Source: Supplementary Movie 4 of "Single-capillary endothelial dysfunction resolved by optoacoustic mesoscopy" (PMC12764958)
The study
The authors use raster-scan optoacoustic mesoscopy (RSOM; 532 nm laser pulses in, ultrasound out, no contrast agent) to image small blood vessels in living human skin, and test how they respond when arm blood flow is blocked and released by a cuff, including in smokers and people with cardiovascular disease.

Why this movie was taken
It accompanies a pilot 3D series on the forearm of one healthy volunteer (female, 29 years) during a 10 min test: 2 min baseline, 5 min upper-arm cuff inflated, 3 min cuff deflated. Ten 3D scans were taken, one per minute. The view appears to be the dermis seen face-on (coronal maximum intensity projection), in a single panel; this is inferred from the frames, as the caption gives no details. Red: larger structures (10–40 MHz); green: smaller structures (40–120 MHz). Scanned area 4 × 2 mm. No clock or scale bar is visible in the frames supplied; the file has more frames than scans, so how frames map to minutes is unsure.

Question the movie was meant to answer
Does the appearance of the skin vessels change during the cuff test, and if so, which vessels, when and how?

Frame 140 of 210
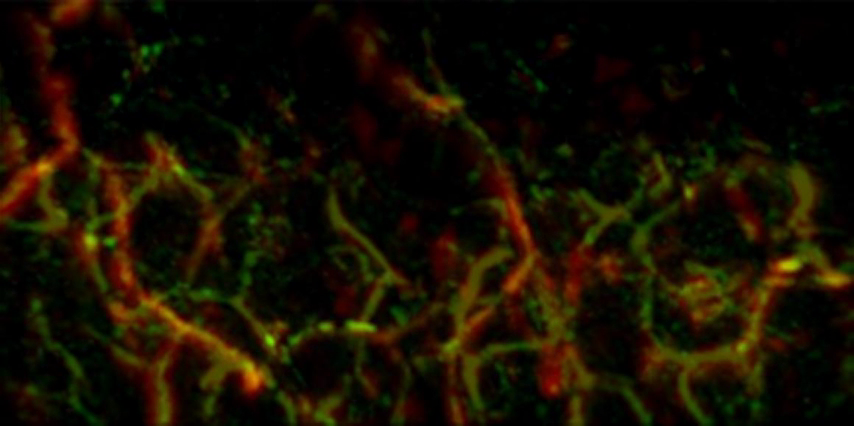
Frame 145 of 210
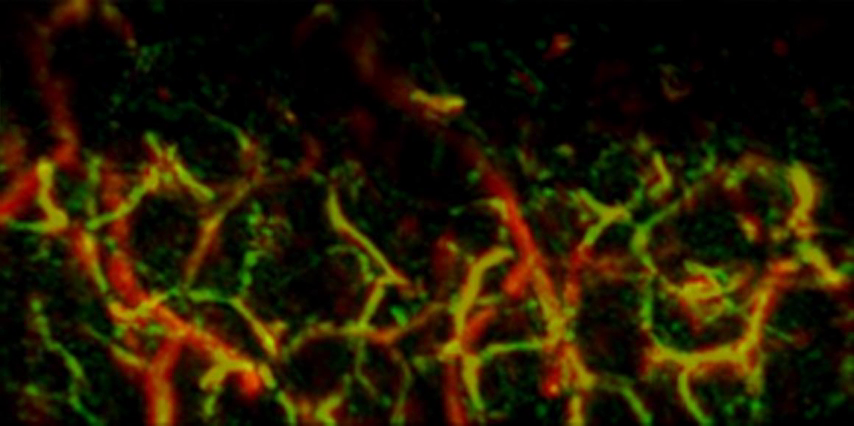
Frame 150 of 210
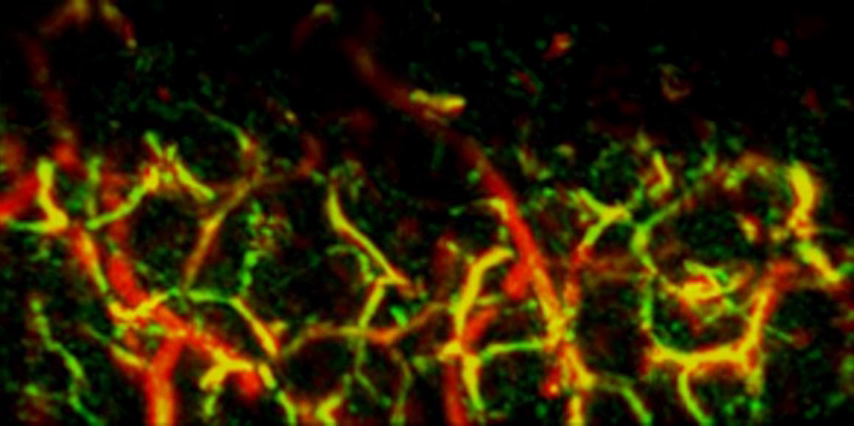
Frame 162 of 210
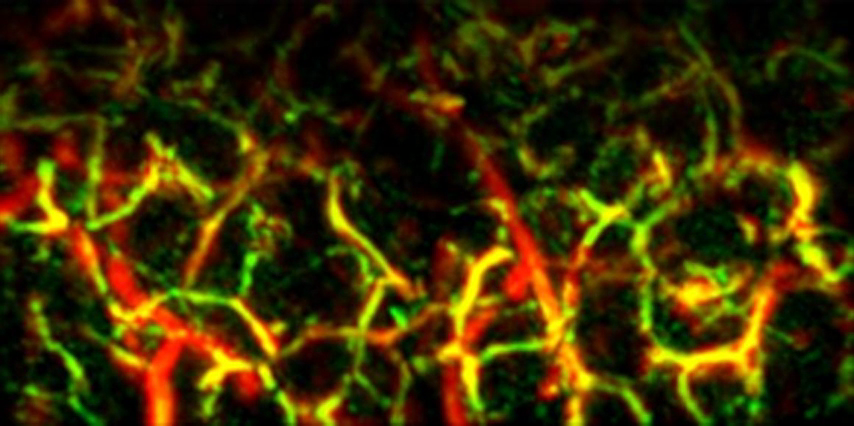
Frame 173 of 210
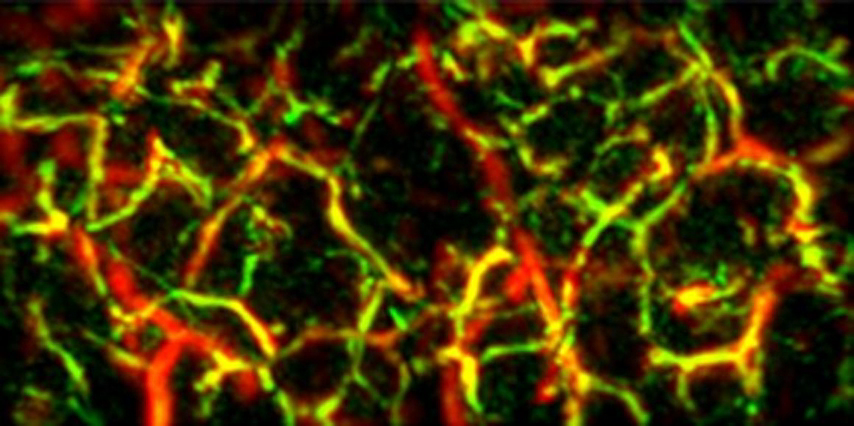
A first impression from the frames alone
A straight filled/empty front may record the arrival of hyperaemic blood within one raster scan. Seen: at frames 150-151 polygons are filled below a nearly straight line while dermis above stays as sparse as during ischaemia. By frames 168-173 the upper vessels return along their old courses. Known: raster scanning records rows one after another. Inference: blood returned mid-scan, so row position acts as a clock with second-scale resolution inside a nominally one-minute scan. The front would then show that mesh and small branches refill within a few rows, much faster than they emptied. Tilt or a coupling change is less likely because the upper field recovers in place.

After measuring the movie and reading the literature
Blood returned midway through one skin scan
In one of ten scans of one volunteer's forearm skin, the upper third looks blood-starved and the rest refilled, most likely because the scanner records line by line and blood came back about a third of the way through the one-minute scan.

When an arm cuff is released, blood rushes back into starved skin. The first reader saw that in one part of this movie only the lower skin had refilled, up to a straight border, and suggested that the border marks the moment blood returned while the scanner was working across the field.

First, what is untested. There is one volunteer and one release, and the border appears in one of ten scans. Row times and scan direction are not published, so the cause is inferred.

The border itself is clearly there. The movie is ten scans joined by cross-fades, so the finding is one image, frame 154; the later 'recovery' is a dissolve into the next scan. On vessels seen in scan 9, brightness climbs from under 0.1 above row 120 to about 1 below row 180, centred near row 160, without detectable tilt. The row step is more than twice that of the seven pairs not involving scan 8. The lower part closely matches the scan after it. The upper part resembles the ischaemic scans before it, though only moderately, and in green not much better than scan 10.

The timing fits a mid-scan release. One scan takes about 60 s, and laser Doppler flow jumps at about 7.35 min in Figure 2i. If scan 8 began at 7.0 min and ran downwards, the border was recorded at about 7.37 min. The paper does not state how scan starts align with that axis. The scan taken as the cuff closed gives partial support for the direction: lower rows had emptied more, but the topmost rows do not fit and later red scans are inconsistent. A splice or contact fault is unlikely, but only raw data would exclude it.

The claim that vessels refill within a few rows is not established. The detector's wide aperture smears even an instant change over 6-12 s, and the fitted width is 9-12 s, with a limit near 17 s. Lower rows continued to brighten relative to scan 9, and a line-scan movie of another volunteer looks slower, about 45 s, with unstable reference bands.

The paper reports the loss and return of vessels and the limits of one-minute scans, but I found no description or panel of this split scan. Its '8 min' panels look like the movie's final scan instead.

The border is an ordinary consequence of line scanning through a sudden event, not anatomy. Its use is practical: a one-minute volume, and any blood volume computed from it, can mix two states.

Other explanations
1. Post-processing splice or failed motion correction: about 0.04. Cannot be excluded without raw data. The cross-fade is excluded, since the split is in the keyframe.
2. Tilt, lost contact or coupling change over the upper field: about 0.04. Against: residual ischaemic pattern there, straight edge, normal scan 9. Movie 3 keeps an epidermal band but projects over y, so it is not decisive; the moderate upper-field correlations leave some room.
3. A true spatial wave of reperfusion: about 0.01. Against: straight over 4 mm, parallel to scan lines, ignores vessel territories.
4. Display scaling: under 0.01; would not give a row-dependent step.
5. Bottom-to-top scanning: would need blood to leave the upper skin mid-scan, against the Doppler trace and scan 9; about 0.005.

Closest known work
Nearest opened: PMC13415847 (passages). Same group of methods: RSOM of forearm skin during cuff occlusion; vessels vanish and reappear, oxygenation recovers in 38 ± 6 s, images about 2 min apart. No within-scan front in the passages read. Left as new: one example of a 3D scan that straddles release, showing both states.
PMC12764958 (source, opened): same data; recovery and 60 s scan time reported, split scan not.
PMC8238964 (opened, passages): reactive hyperaemia by OCT angiography after local pressure; 30 s scans begin after release, so the transition is avoided.
PMC9120110 (opened, passages): faster RSOM; treats long scans as a motion problem.
PMC11624498, PMC9605317 (not opened, abstract openings only): optoacoustic imaging of reactive hyperaemia.
Established knowledge: a line-by-line scanner turns a sudden change into an edge along the scan line.

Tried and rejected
Front fits on whole-row or block means: unstable where blocks lack vessels, giving midpoints from row 56 to 163; replaced by a vessel-masked fit.
Reading the frames as a time course: rejected, cross-fades.
Movie 5 as support for fast refill: came out slower. Dermal bands took about 45 s to near baseline in the other volunteer; but the epidermal and deep bands also jumped and the trace may be smoothed, so it is weak evidence against fast refill in general.
Movies 1 and 2: folders summarised by mean brightness only; viewing failed, so not counted.
Searches for a published within-scan refill front: none found in five searches.

